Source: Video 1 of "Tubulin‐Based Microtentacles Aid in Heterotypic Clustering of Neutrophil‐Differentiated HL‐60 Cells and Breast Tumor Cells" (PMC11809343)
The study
The authors use HL-60 cells, a human promyelocytic leukemia line grown in suspension, made to overexpress Bcl-2. Culture in 1.3% DMSO for 7 days turns them into neutrophil-like cells. They study microtubule-based surface protrusions (microtentacles) and cell clustering, migration and attachment, with and without the tubulin drug Vinorelbine.

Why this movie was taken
It is one of a set of four attachment movies. This one shows undifferentiated HL-60 Bcl-2 cells with no drug; a companion movie shows day 7 differentiated cells. Cells were seeded at 50,000 per well in 24-well plates coated with fibronectin. Phase contrast, single panel, no fluorescent marker. The methods give one image every 2 min for 24 h at 10x (a figure legend says 60x for related stills); no clock is printed and the file has only about 103 distinct frames, so the interval and span of this file are unsure. Scale bar 100 µm.

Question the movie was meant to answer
Do undifferentiated cells placed over fibronectin attach to it during the recording, and if so, when?

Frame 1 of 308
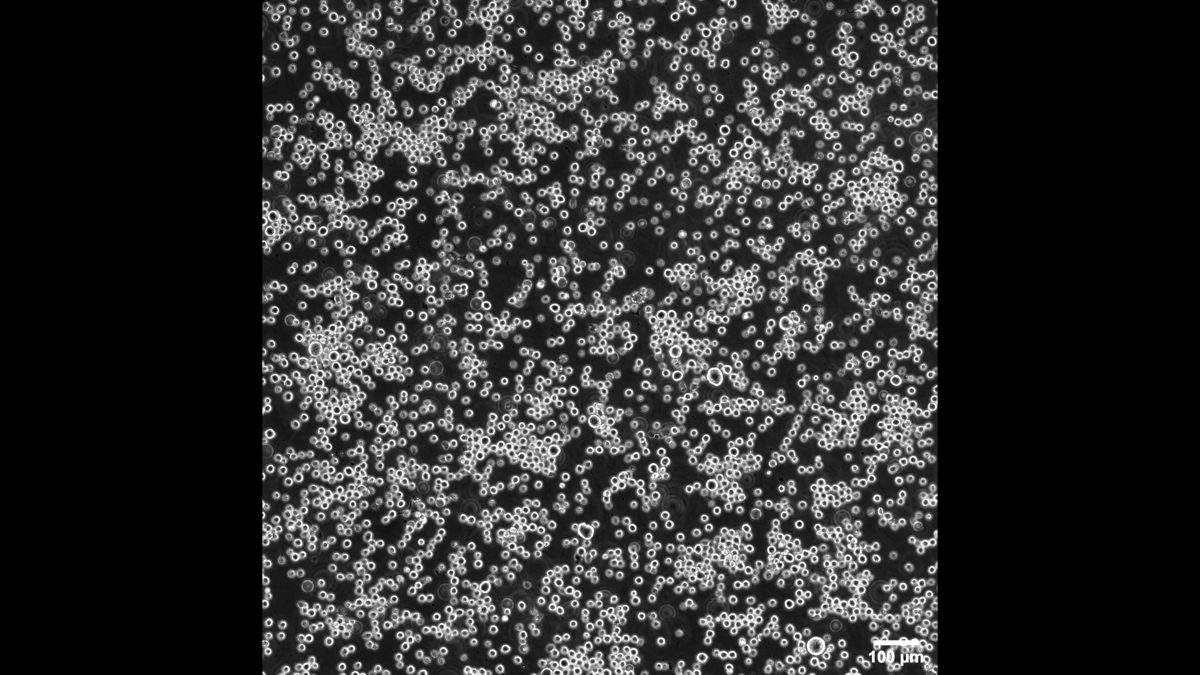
These are undifferentiated HL-60 cells, promyelocyte-like leukemia cells that normally grow in suspension, settled over fibronectin. In other work HL-60 cells adhered to fibronectin-coated wells in serum-free medium (PMC2843713), probably through β1 integrins such as α4β1 and α5β1, but firm attachment also requires those integrins to be activated, clustered and coupled through talin to actin. Differentiation toward neutrophils raises the β2 integrin CD11b/CD18 and brings the ability to migrate (PMC2892486), which these cells have not been induced to do. Forced Bcl-2 blocks mitochondrial apoptosis and should help them survive. The test is whether they can grip the matrix without drug or differentiation.

At the start, nearly all cells are round with a bright phase halo, as expected of thick, near-spherical cells, so the population shows no sign of spreading. One narrow, halo-free profile left of centre is a possible exception, either an already flattened cell or a remnant. Roundness alone does not exclude weak tethering; staying put over time, or flattening, will be the better evidence. Many cells touch in chains and loose patches, which could reflect cell–cell adhesion or simply uneven settling. A few defocused cells probably still lie above the substrate. Scattered much larger cells may be polyploid or swollen, and granular remnants suggest some death despite Bcl-2.

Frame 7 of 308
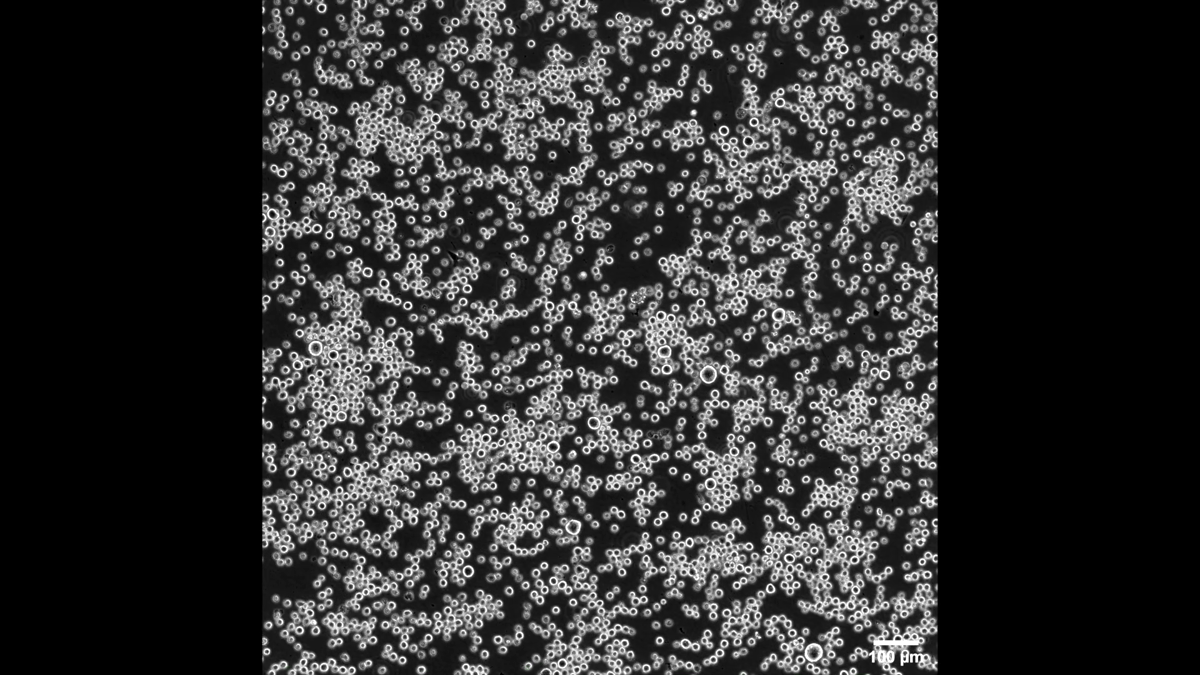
The undifferentiated cells are still settling and rearranging over the fibronectin, and almost none has attached firmly. Fewer ringed, out-of-focus cells remain above the layer, which suggests that late arrivals have come down. The round cells drift together, up and to the left by about 10 µm between successive new images, while marks on the substrate stay put. A gentle flow in the medium is the likeliest cause, and the cells' grip on the matrix must be weak or absent. As they drift, singles and chains draw into denser patches, probably because touching cells stick loosely together.

One cell behaves differently. Left of centre, the narrow profile becomes a dark, three-cornered cell that holds its site while its neighbours slide past. Losing the halo while gaining corners is what a cell does when it flattens and pulls on a few fixed points, so this is probably a first attached cell, gripping through integrins coupled to actin. The rest stay round and bright-haloed, without lamellae. Holding position is not proof of adhesion by itself, because crowding can pin a cell and a granular dead remnant stays put too.

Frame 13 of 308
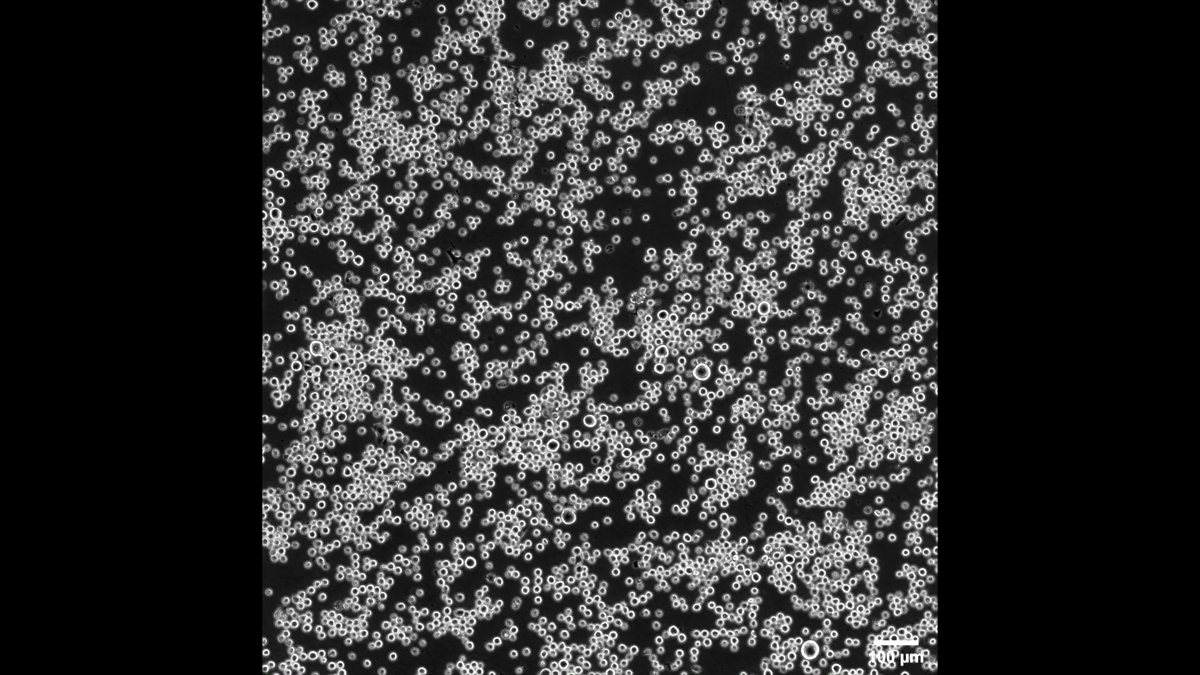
Most cells keep gathering into patches without gripping the fibronectin. Loose singles and short chains have been drawn into denser islands, and the cell-poor gaps between these have widened. Several large cells right of centre have moved roughly 20–40 µm, the same way as the general drift, while granular remnants and debris on the substrate have stayed put. That makes the motion a real sliding of cells over the matrix, and any integrin–fibronectin bonds under these cells must be too few or too short-lived to hold them.

The shared direction favours gentle flow in the medium, but it does not by itself explain the clumping. Probably cells that collide stick weakly to one another and then travel or stop as a group. The large cells within the densest patches have barely moved, which fits crowding as well as tethering.

The dark, three-cornered cell left of centre keeps its site against this flow and reworks its points, which supports living attachment over a collapsed remnant. Nearly all the others remain round and bright-haloed, with no lamellae. Apparent pauses between moves come from repeated images, not stop-and-go behaviour.

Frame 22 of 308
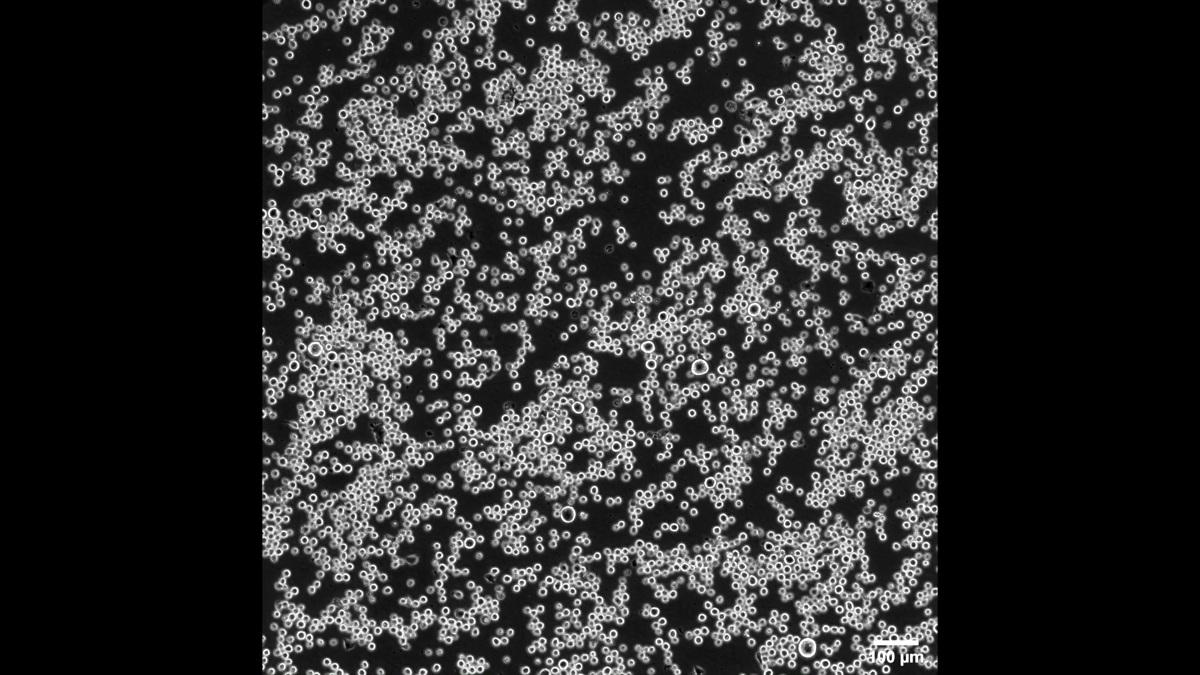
The undifferentiated cells are still reorganising mainly as loose, mobile aggregates. Gaps below the central islands and along the lower-left margin have opened further as cells pack into islands and strands. These aggregates deform as they move: one central patch has loosened, with two large cells and neighbouring chains shifting out of it. Cell–cell contacts are therefore probably weak and exchangeable.

The general drift up and to the left continues, slowed to about 6 µm between new images, so flow in the medium still explains much of the motion. Several large cells near the centre slid about 20–40 µm leftward, and one at lower left moved a similar distance upward, both consistent with it. Others, including the very largest and some in dense patches to the right, moved little; they may be tethered, crowded or simply heavier.

A few cells have attached. The cell left of centre keeps its site and swings its points, and near the right margin one broad, dark, halo-free cell and one long, curved one now lie flat among round neighbours. These are isolated cases; nearly all cells remain round, without integrin-driven spreading.

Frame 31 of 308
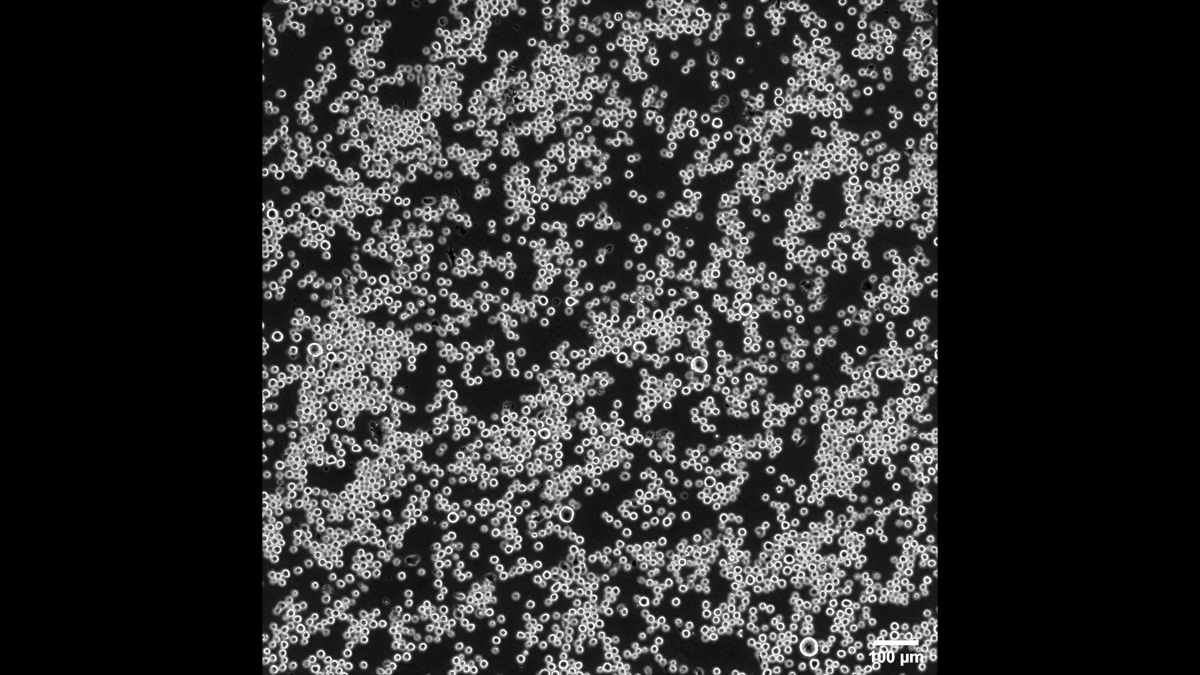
Most undifferentiated cells still do not hold a place on the fibronectin. They keep trading neighbours and packing into islands, while gaps become more sharply bounded, notably inside the upper-left and lower-left patches, where rims of crowded cells now surround cleared matrix. Above the centre, a loose patch has rearranged into a ring.

Near the centre, two touching large cells show how loose these contacts are: the lower one has moved about 60 µm and swung round to its partner's lower left, while the partner moved only about 20 µm, and they remain close together. That fits weak, swivelling cell–cell adhesion, or simple crowding, better than anchorage to matrix. Several of the largest cells have scarcely moved, yet they remain round, so their stillness could be weight or weak tethering.

Single cells, however, are attaching. Right of centre, at the edge of a clearing, a small cell loses its halo at the end of the interval and stretches into a narrow, dim body. The cell left of centre has drawn out into a long, narrow form at the same site, and the flattened cells near the right margin persist. Integrin-based grip is the likely cause, though some dim profiles could be dying. A residual drift up and to the left still carries the unattached cells.

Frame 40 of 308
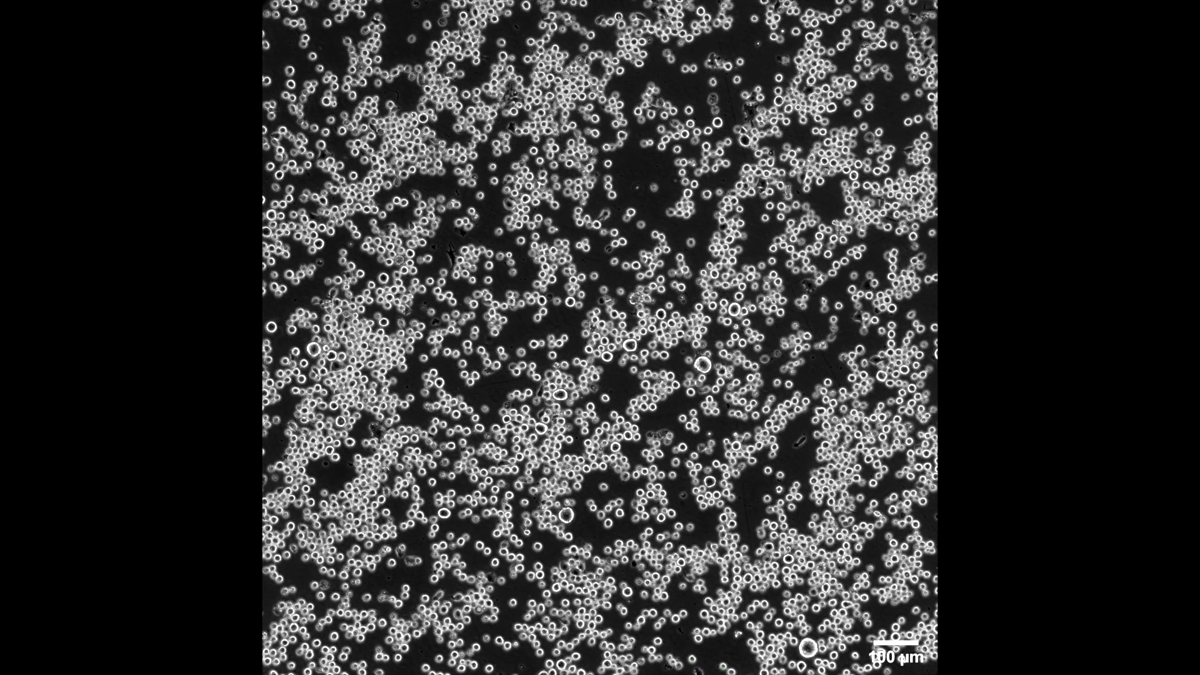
The undifferentiated cells remain a mobile, weakly bonded population, and their patterns prove temporary. The ring above the centre has broken up as cells along its rim regrouped, and the matrix to its right has been almost emptied of scattered cells. The upper-left clearing has partly filled, whereas the lower-left one persists. At right of centre, cells have drawn into a diagonal strand. Such turnover suggests that cell–cell contacts break and re-form readily, with little anchorage to fibronectin.

The two large cells near the centre both slid leftward, about 20 and 35 µm, and stayed close. The very largest cells have again barely moved but remain round, so weight, crowding or weak tethering could still explain it. One large cell in the patch below this pair has become oval and stayed so, probably through squeezing by neighbours or cortical activity; it shows no lamella.

The attached exceptions are gaining ground slowly. The small cell in the clearing right of centre is now a dark, elongated body that keeps its place while bending and turning, and a dark, narrow cell shows at the left edge of the patch holding the oval cell. Changing outline at a fixed site favours live, actin-driven spreading. Most cells show none.

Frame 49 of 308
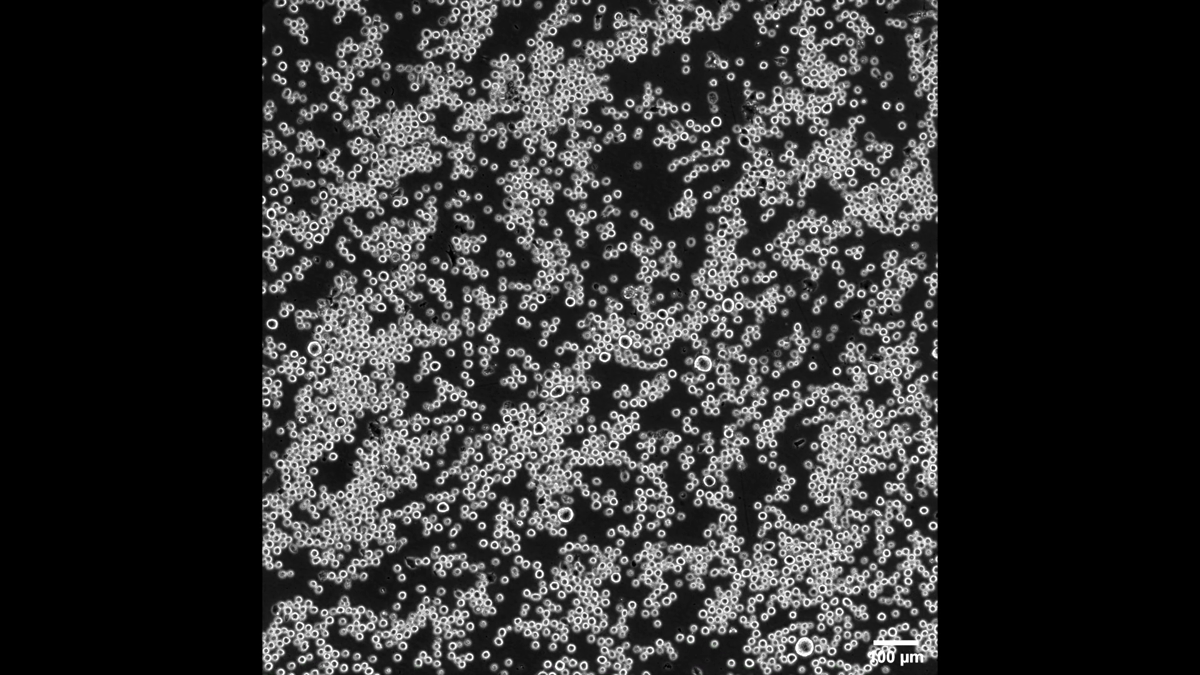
Most undifferentiated cells keep exchanging neighbours rather than attaching. The diagonal strand right of centre has come apart, while cells below the centre have lined up in an arc around a newly cleared patch of matrix. The clearing above the centre has widened, and a bare band has opened across the lower left. Such regrouping still fits weak contacts between cells and few lasting integrin–fibronectin bonds.

The large cells have moved less than before: the central pair slid only about 5–15 µm, and the very largest cells little or not at all. Calmer local flow is the simplest explanation, because the shared drift of the whole population has itself fallen to about 4 µm between new images; weak tethering cannot be excluded, though these cells remain round. The oval cell below the pair has tilted its long axis while staying in its patch. It was probably turned by jostling neighbours or its own cortical activity; no cleavage furrow or lamella is evident.

A few flattened cells hold on. The dark, elongated cell in the clearing right of centre turns and shortens without leaving its site, and the branched one left of centre also stays. Spreading remains the exception.

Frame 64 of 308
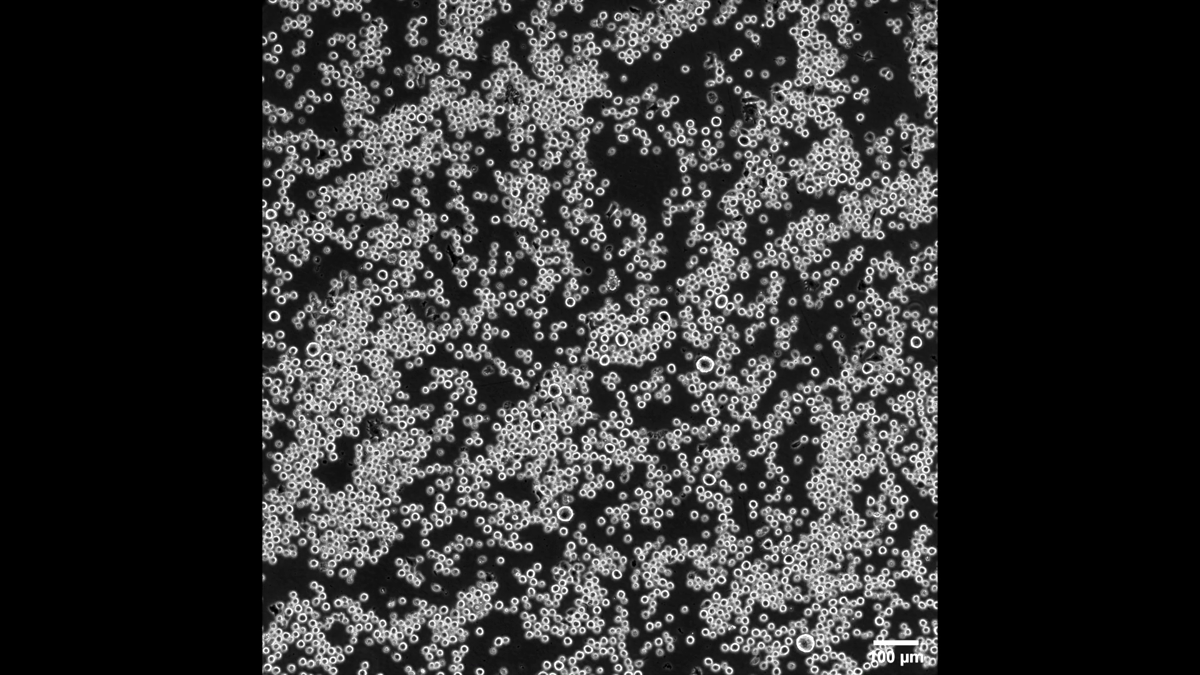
Most undifferentiated cells still have no lasting hold on the fibronectin, and their motion is becoming calmer as the shared drift nearly dies away. A granular, blebbed cell above the central pair, probably dying, has moved steadily about 45 µm leftward and upward, mostly through sparse surroundings. A damaged cell can therefore move as far as intact ones, so travel here need not mean active motility.

Intact cells keep exchanging neighbours. The short rows beside the upper clearing have regrouped into new chains, and the arc below the centre has broken up, with cells partly refilling the space it enclosed. The upper clearing persists. The oval cell has become nearly round again, so its elongation was reversible. The very largest cells shift only a few micrometres, but stay round and bright-haloed; weak tethering and sheer weight remain equally plausible.

The attached minority is adding members. A spindle-shaped cell has drawn out at the lower edge of the upper clearing, further dark, cornered cells show in the patch below the central pair, and the elongated cell right of centre still holds its place. Each probably grips through integrins coupled to actin, but there is no population-wide flattening.

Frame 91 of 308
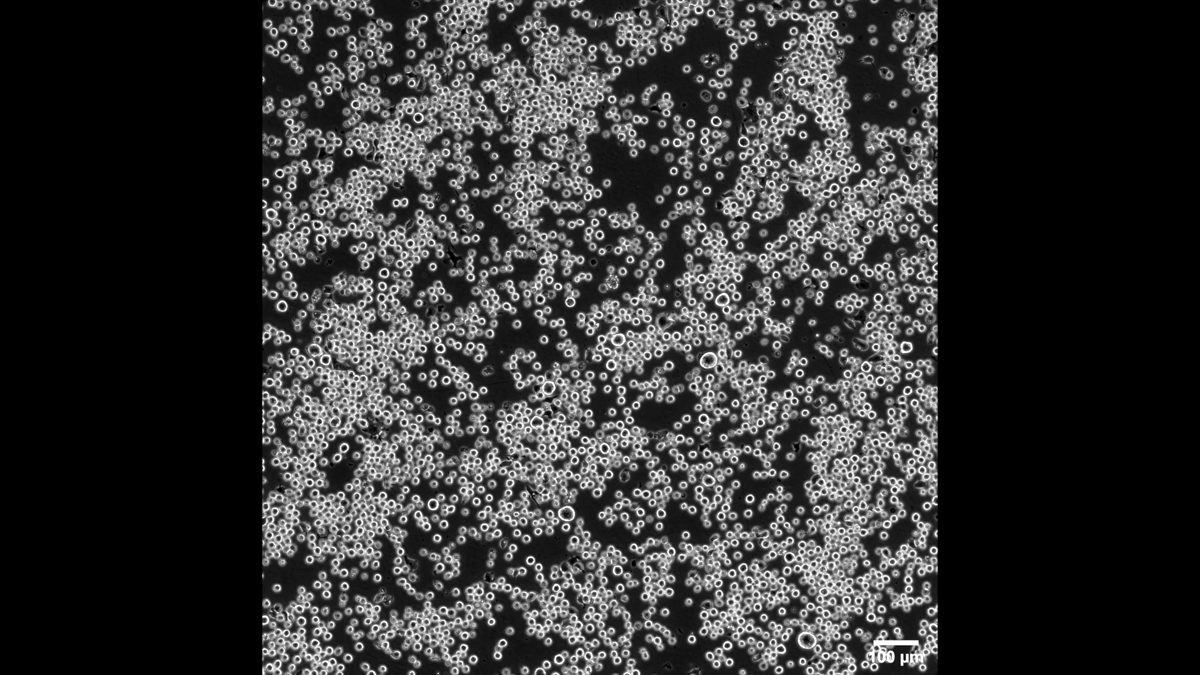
A small minority of the undifferentiated cells is attaching, and its number is rising: dark, halo-free profiles on the matrix, though they include some debris, increase from about 30 to about 50 in this interval. Right of centre, the small dark cell that had long been elongated becomes angular early in the interval and then keeps changing corners at its site while bright, round neighbours shift around it. Holding a fixed place while reshaping fits a thin cell pulled out by integrin–fibronectin contacts coupled to actin. More dim, elongated or angular cells also appear farther right, and the stationary cell left of centre goes from narrow to branched.

Collapse of dying cells could look similar. The blebbed cell that drifted earlier now stays put, so stillness alone does not show healthy adhesion.

One large cell below and right of centre, still round and haloed, grows a faint, ragged fringe by the end of the interval, perhaps the first thin lamella. Most cells remain round and bright-haloed. They now shift less between images, with almost no shared drift, but still exchange neighbours. The very large cell right of centre has a weaker halo and a granular interior; flattening, degeneration or a focus shift could explain this.

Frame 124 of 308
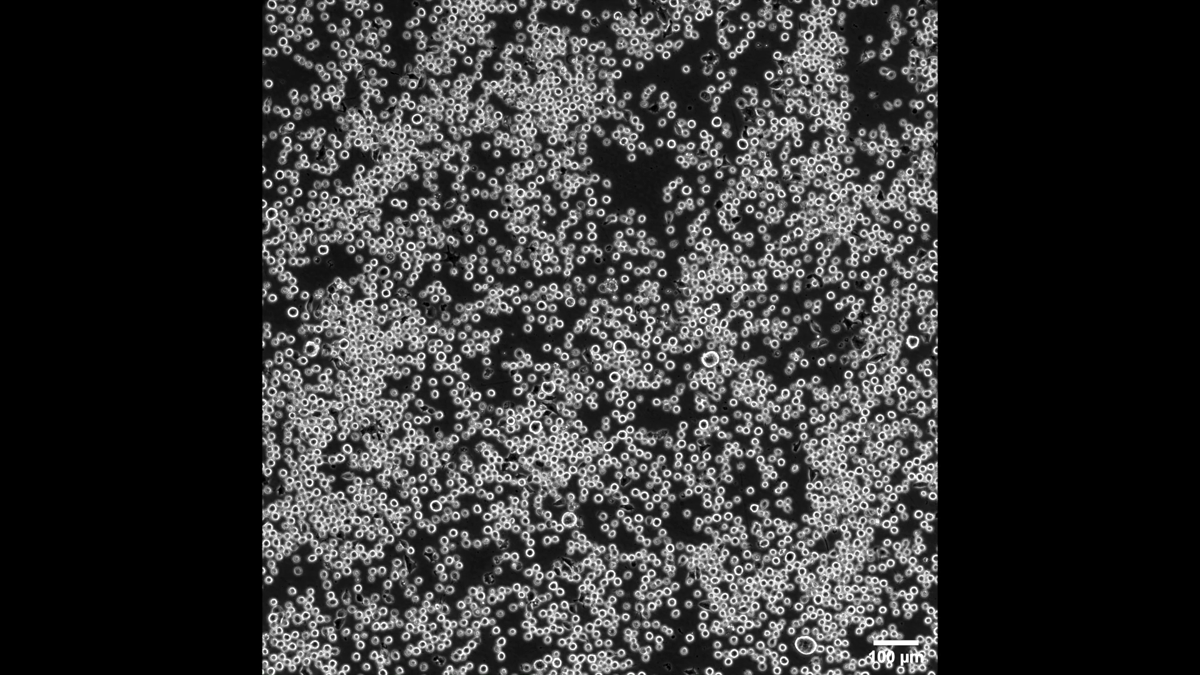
A growing minority of the undifferentiated cells attaches to the fibronectin; dark, halo-free profiles rise from about 50 to about 80. The dark angular cell right of centre stays at its site while its outline stretches and then shortens, and a second dark, pointed cell emerges nearby at the dense patch's edge. Around the bare gap above them, dim cells become triangular, star-shaped or spindle-like. Persistent anchorage with changing corners favours living cells whose actin pulls on integrin-based contacts.

Two large cells show the transition itself. One, up and left of the very large cell right of centre, has a dark body inside a bright rim until about frame 118, then loses the rim and sends out arms. The other, below and right of centre, spreads its thin fringe while its halo shrinks to a crescent.

Most cells remain round, haloed and loosely associated: the left-hand islands have loosened, and the lower-left clearing has filled. The very large cell right of centre has regained its bright halo, so its earlier dimming was not lasting flattening. Just above it, another large cell divides into several lobes early in the interval and stays lobed. This could be blebbing under stress, or an abnormal division splitting a polyploid cell more than two ways.

